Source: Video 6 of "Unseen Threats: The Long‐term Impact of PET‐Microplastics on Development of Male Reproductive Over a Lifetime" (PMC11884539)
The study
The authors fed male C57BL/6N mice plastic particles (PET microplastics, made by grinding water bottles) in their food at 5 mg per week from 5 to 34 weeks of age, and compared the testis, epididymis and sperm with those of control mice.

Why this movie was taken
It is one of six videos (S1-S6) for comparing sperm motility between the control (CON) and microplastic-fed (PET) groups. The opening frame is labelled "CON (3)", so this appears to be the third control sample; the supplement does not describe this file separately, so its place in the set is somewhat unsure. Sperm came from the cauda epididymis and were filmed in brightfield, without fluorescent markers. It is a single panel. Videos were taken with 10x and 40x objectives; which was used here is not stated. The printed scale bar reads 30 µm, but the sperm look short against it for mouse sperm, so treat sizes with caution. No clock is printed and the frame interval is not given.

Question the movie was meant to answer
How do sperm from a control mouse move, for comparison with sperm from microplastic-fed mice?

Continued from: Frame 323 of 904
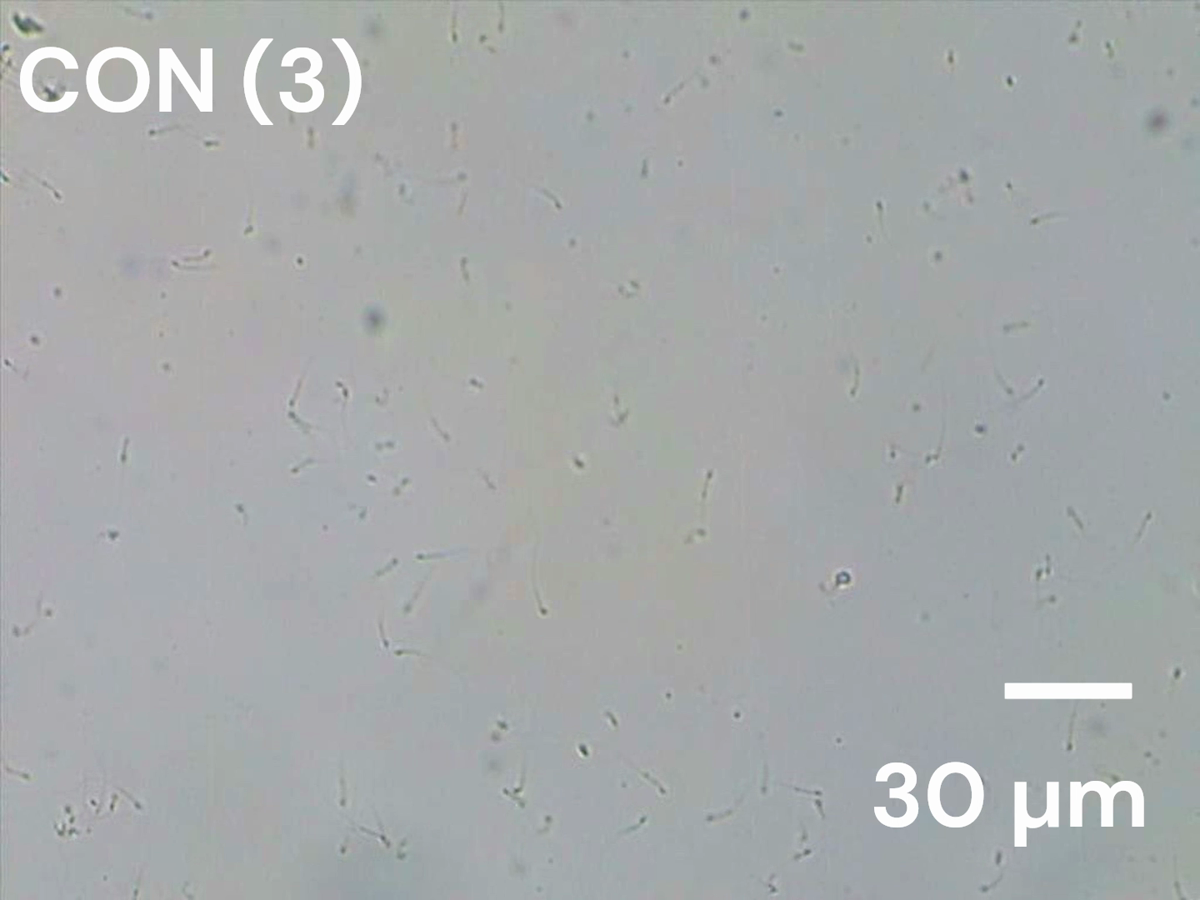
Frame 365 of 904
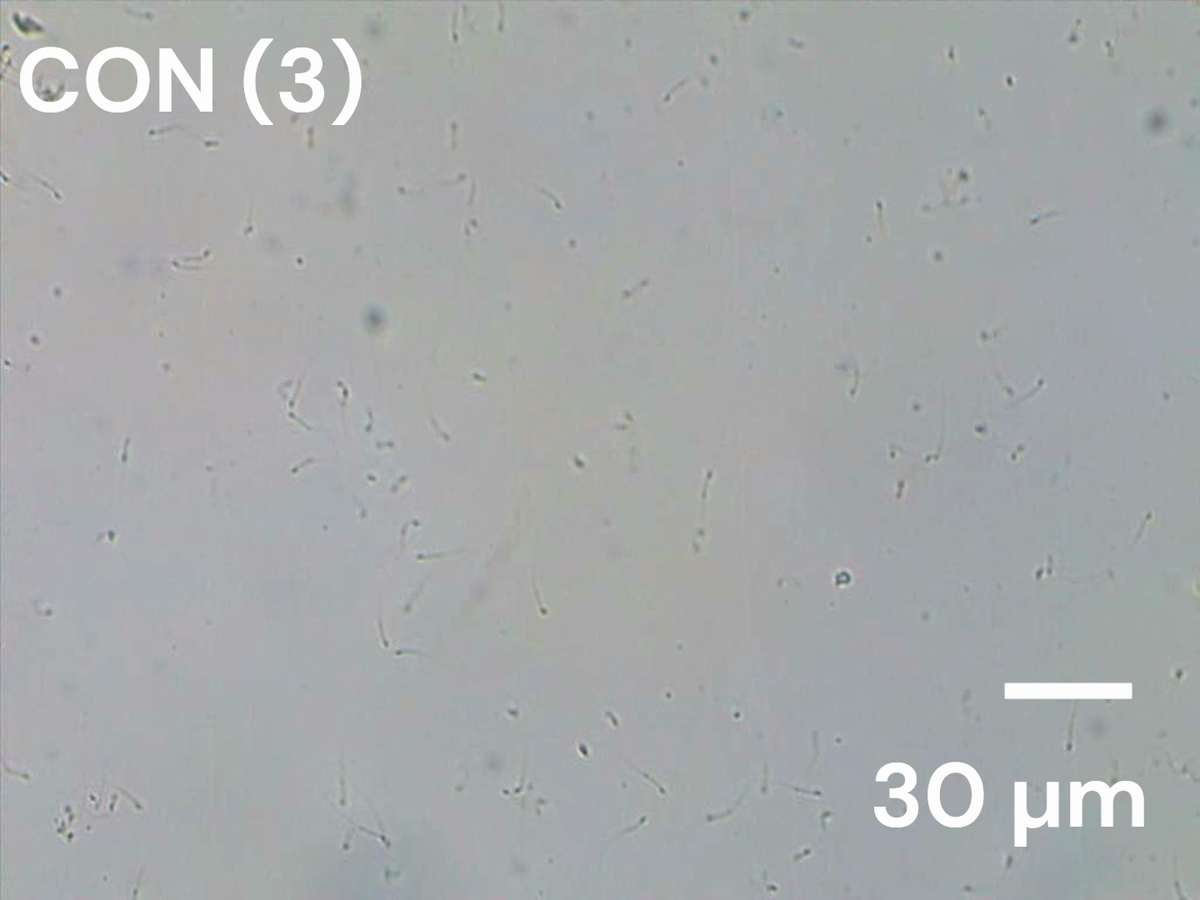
The slow swimmers among these control sperm keep converting their beat into steady travel on independent courses. Beside the fixed long-tailed group left of centre, one sperm alternates between hooked and straight as it moves up and to the right by more than its visible length, passing the head of a stationary neighbour without stopping. Farther below, another leaves a nearly fixed cell and travels down and to the left by about two visible lengths. A third swims right and downward by more than its own length, flexing as it goes, then fades near a motionless tail, probably by tilting or changing depth. Opposing headings again argue for dynein-driven propulsion rather than flow.

The central pair that overlapped remains close, with two faint outlines now one above the other. Their identities are uncertain, so passing, loose attachment and chance proximity all remain possible. The sperm above them flexes in place, as would a tethered cell. Many others are unchanged, with no clear loss of motility.

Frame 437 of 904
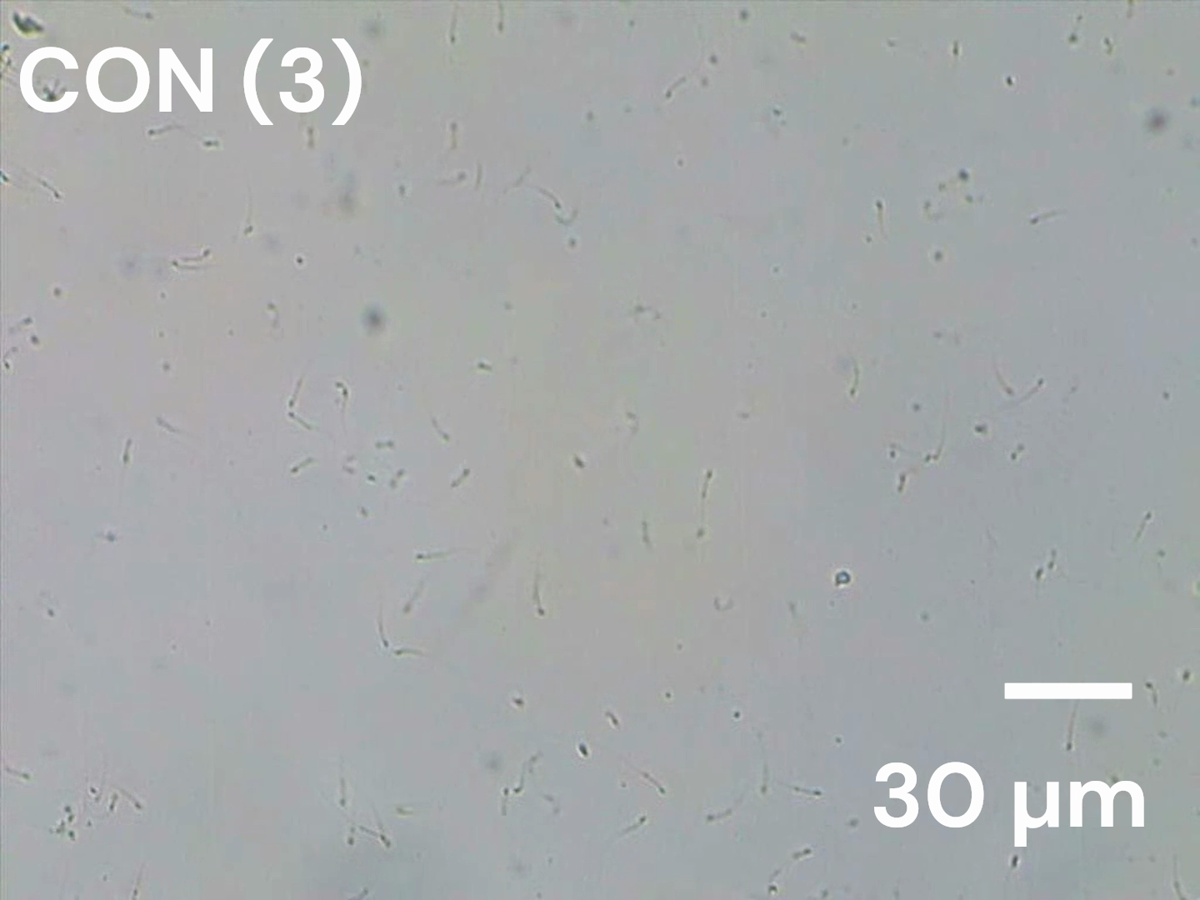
Several control sperm make steady, directional progress, and the central overlap proves to have been a pass rather than attachment. The mobile sperm moves steadily downward from its partner by more than two visible lengths, flexing as it goes. The partner stays put and keeps changing outline, which strengthens the case for a tethered head. The sperm beside the long-tailed group continues up and to the right, while another leaves the round particle leftward. These sustained, opposing courses imply that repeated dynein-driven bends add up to net thrust.

Another sperm swims down onto a stationary cell's tail and is now nearly aligned with it. This is probably a chance crossing, since it is too early to infer binding. The upper central sperm, which I called tethered-like, creeps slightly down and right as it fades, so slow swimming with tilt or depth change now fits better. The cell below the upright sperm still swings in place, and many neighbours remain fixed.

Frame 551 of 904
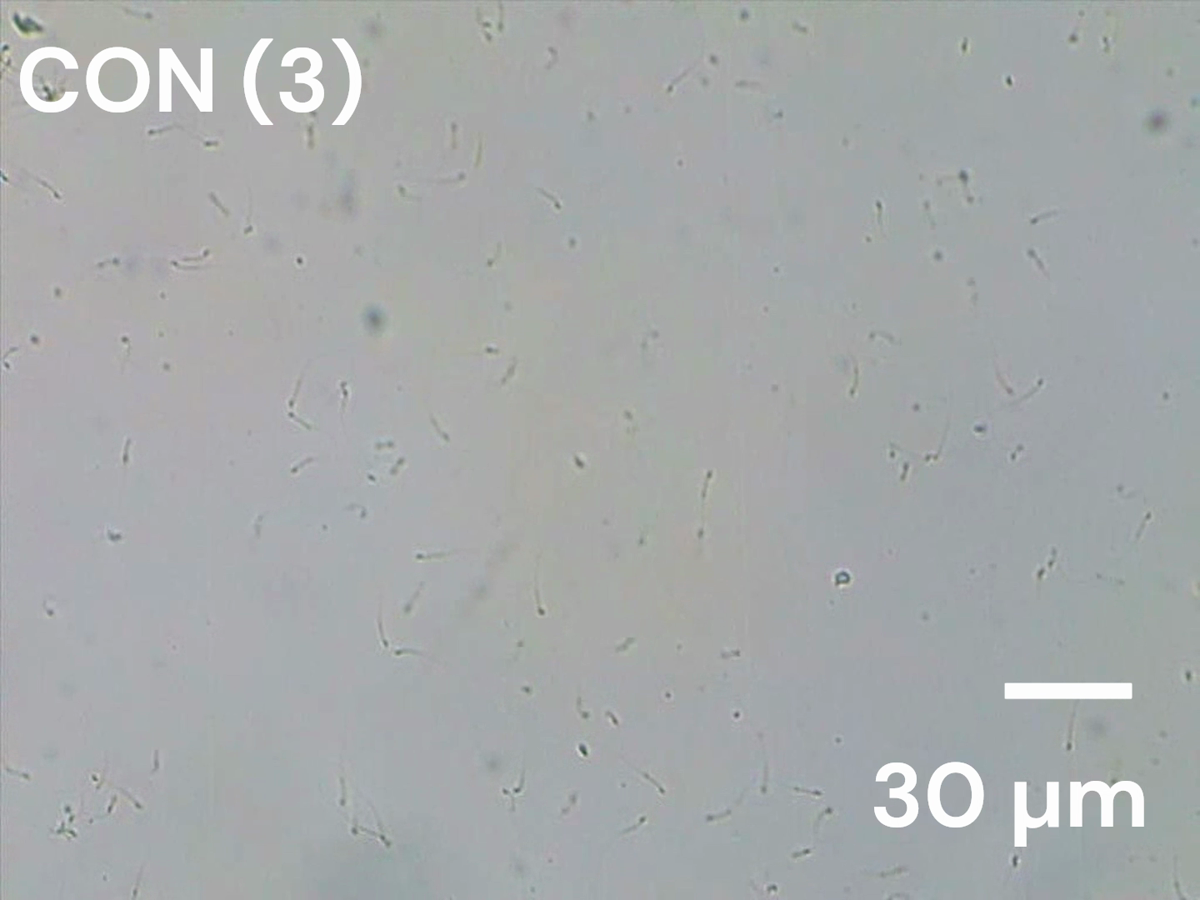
Sustained, self-steered swimming is now clearest in these control sperm, because more than a dozen cells hold their courses, several of them over many visible lengths. The fastest are two sperm on the right that climb by about six or seven lengths, at roughly twice the pace of the others. The sperm that passed the long-tailed group keeps going up and to the right, redrawing its bend as it goes. The mobile sperm from the central pair heads down and to the right and appears to cross the leftward swimmer from the round particle; both continue without lasting contact. Another climbs out of the small cluster lower down.

These nearly straight paths do not require a symmetric beat: in other work, mouse sperm with an asymmetric beat also swim straight on average by rolling about their long axis in step with the beat (PMC4354980). Nothing here shows clear hyperactivation.

The stationary cell that had a sperm aligned on its tail is alone again, so that contact was also transient. The cell below the upright sperm and the partner left behind still flex in place, consistent with tethered heads. Motility shows no visible decline.

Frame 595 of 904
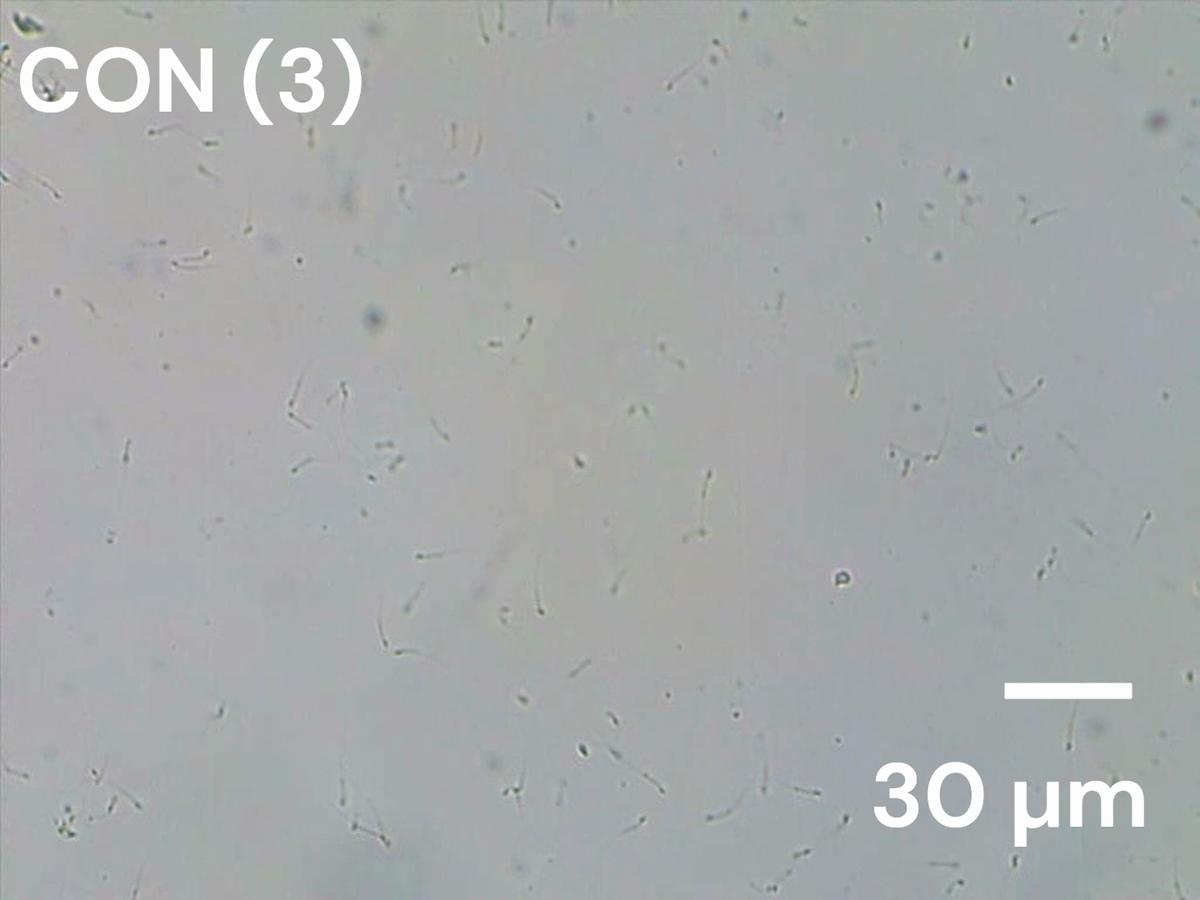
The control sperm hold their separate courses, so the progressive cells keep turning each beat into net thrust. The leftward swimmer goes on left and slightly down by more than its own visible length, redrawing its bend, while the sperm it crossed moves downward and fades, probably tilting or leaving the focal plane. Below them, another sperm moves down and to the right past a stationary short body toward the tail of a fixed cell; given the earlier passes, this is probably a chance approach. A faint cell near the upright sperm swims down and to the left by nearly two lengths and becomes sharper, as if rising or sinking into focus. The sperm climbing from the lower cluster now passes the head of a motionless long-tailed cell.

By contrast, the cell below the upright sperm and the partner left behind flex through changing outlines almost on the spot, consistent with active axonemes on tethered heads. Many neighbours remain fixed, and motility shows no clear rise or decline.

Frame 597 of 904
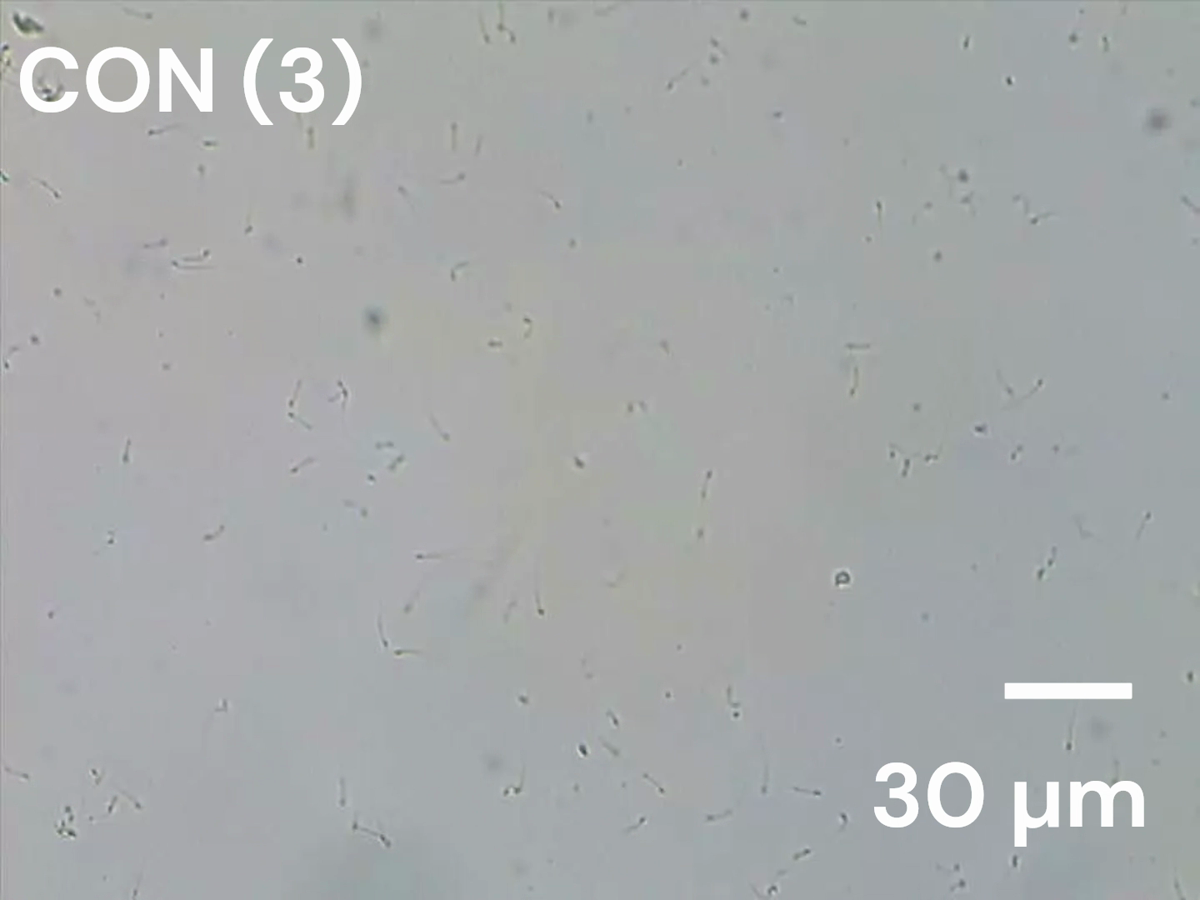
The flagella of these control sperm again cycle much faster than the cells travel: within two frames several redraw their bend while no head makes clear net progress. On the right, one sperm goes from nearly straight to sharply bent, and another above it shrinks from an elongated outline to a compact spot, probably by rolling or tilting as it beats. The cell below the upright sperm changes from crosswise to compact, and a sperm in the upper centre curls from a slanted posture into a hook. Left of centre, a faint sperm sharpens into a curved one, probably by tilting back into view rather than arriving. Such rapid changes fit dynein-driven bending with ATP still available.

The fixed cells keep their places and postures. Some of their distal tails also look fainter, so this fading reflects image softening, not a loss of motility. The interval is too short to judge progress.

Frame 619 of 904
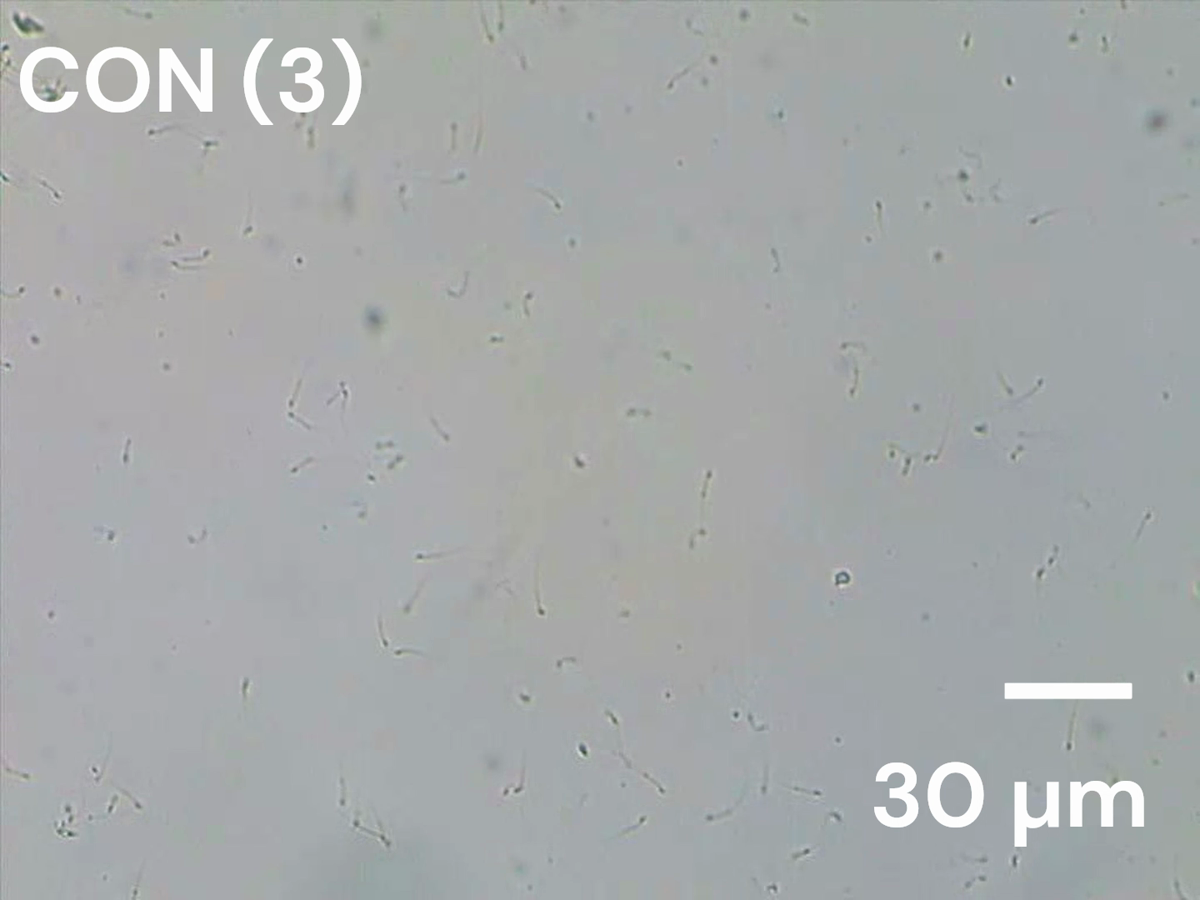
The motile control sperm keep making slow net progress on unrelated headings. Right of centre, one sperm climbs by more than its visible length and goes from faint to distinct, probably rising or sinking into the focal plane as it swims. Below centre, one creeps downward by about its own visible length while another edges leftward. In the upper centre, a flexing sperm works upward while its neighbour slips slightly down. With fixed cells among them, these opposing paths again point to independent dynein-driven thrust.

The partner left behind and the cell below the upright sperm run through spot-like, crosswise, slanted and hooked outlines without leaving their places. A longer look than the last note's two frames therefore still favours tethered heads, although an ineffective beat could look similar. Beside the long-tailed group, one sperm repeatedly fades and sharpens as it edges upward, so tilt or depth change, not arrest, probably explains its blinking. Overall motility shows no clear change.

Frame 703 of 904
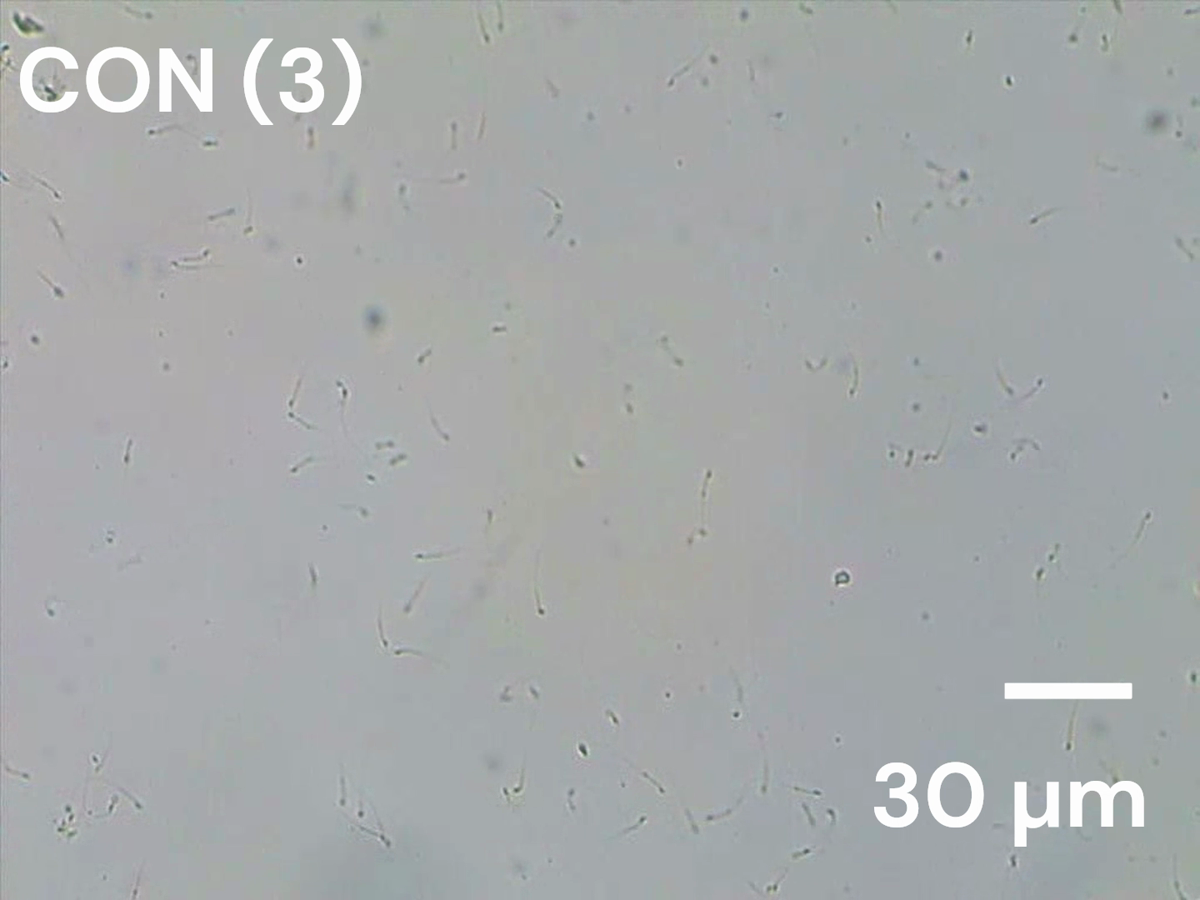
Progressive swimming again stands out in these control sperm, with one cell showing how a reversing bend gives net thrust. To the right, a sperm lying across the head end of a fixed upright cell moves left by about its own visible length. Its tail appears as a downward arch, then as an upward curve. Dynein is therefore probably driving bends to both sides that largely cancel sideways but add up along the cell's axis.

Nearby, the sperm that was climbing right of centre goes on upward for several visible lengths, fading as it goes. Another in the upper centre rises steadily until it lies beside a fixed curved cell, probably a chance approach. A fourth, near the fixed cluster on the right, heads up and to the left and fades.

The cell below the upright sperm and two central cells keep flexing with little or no travel. Progressive, tethered-looking and fixed sperm still coexist, without visible decline in motility.

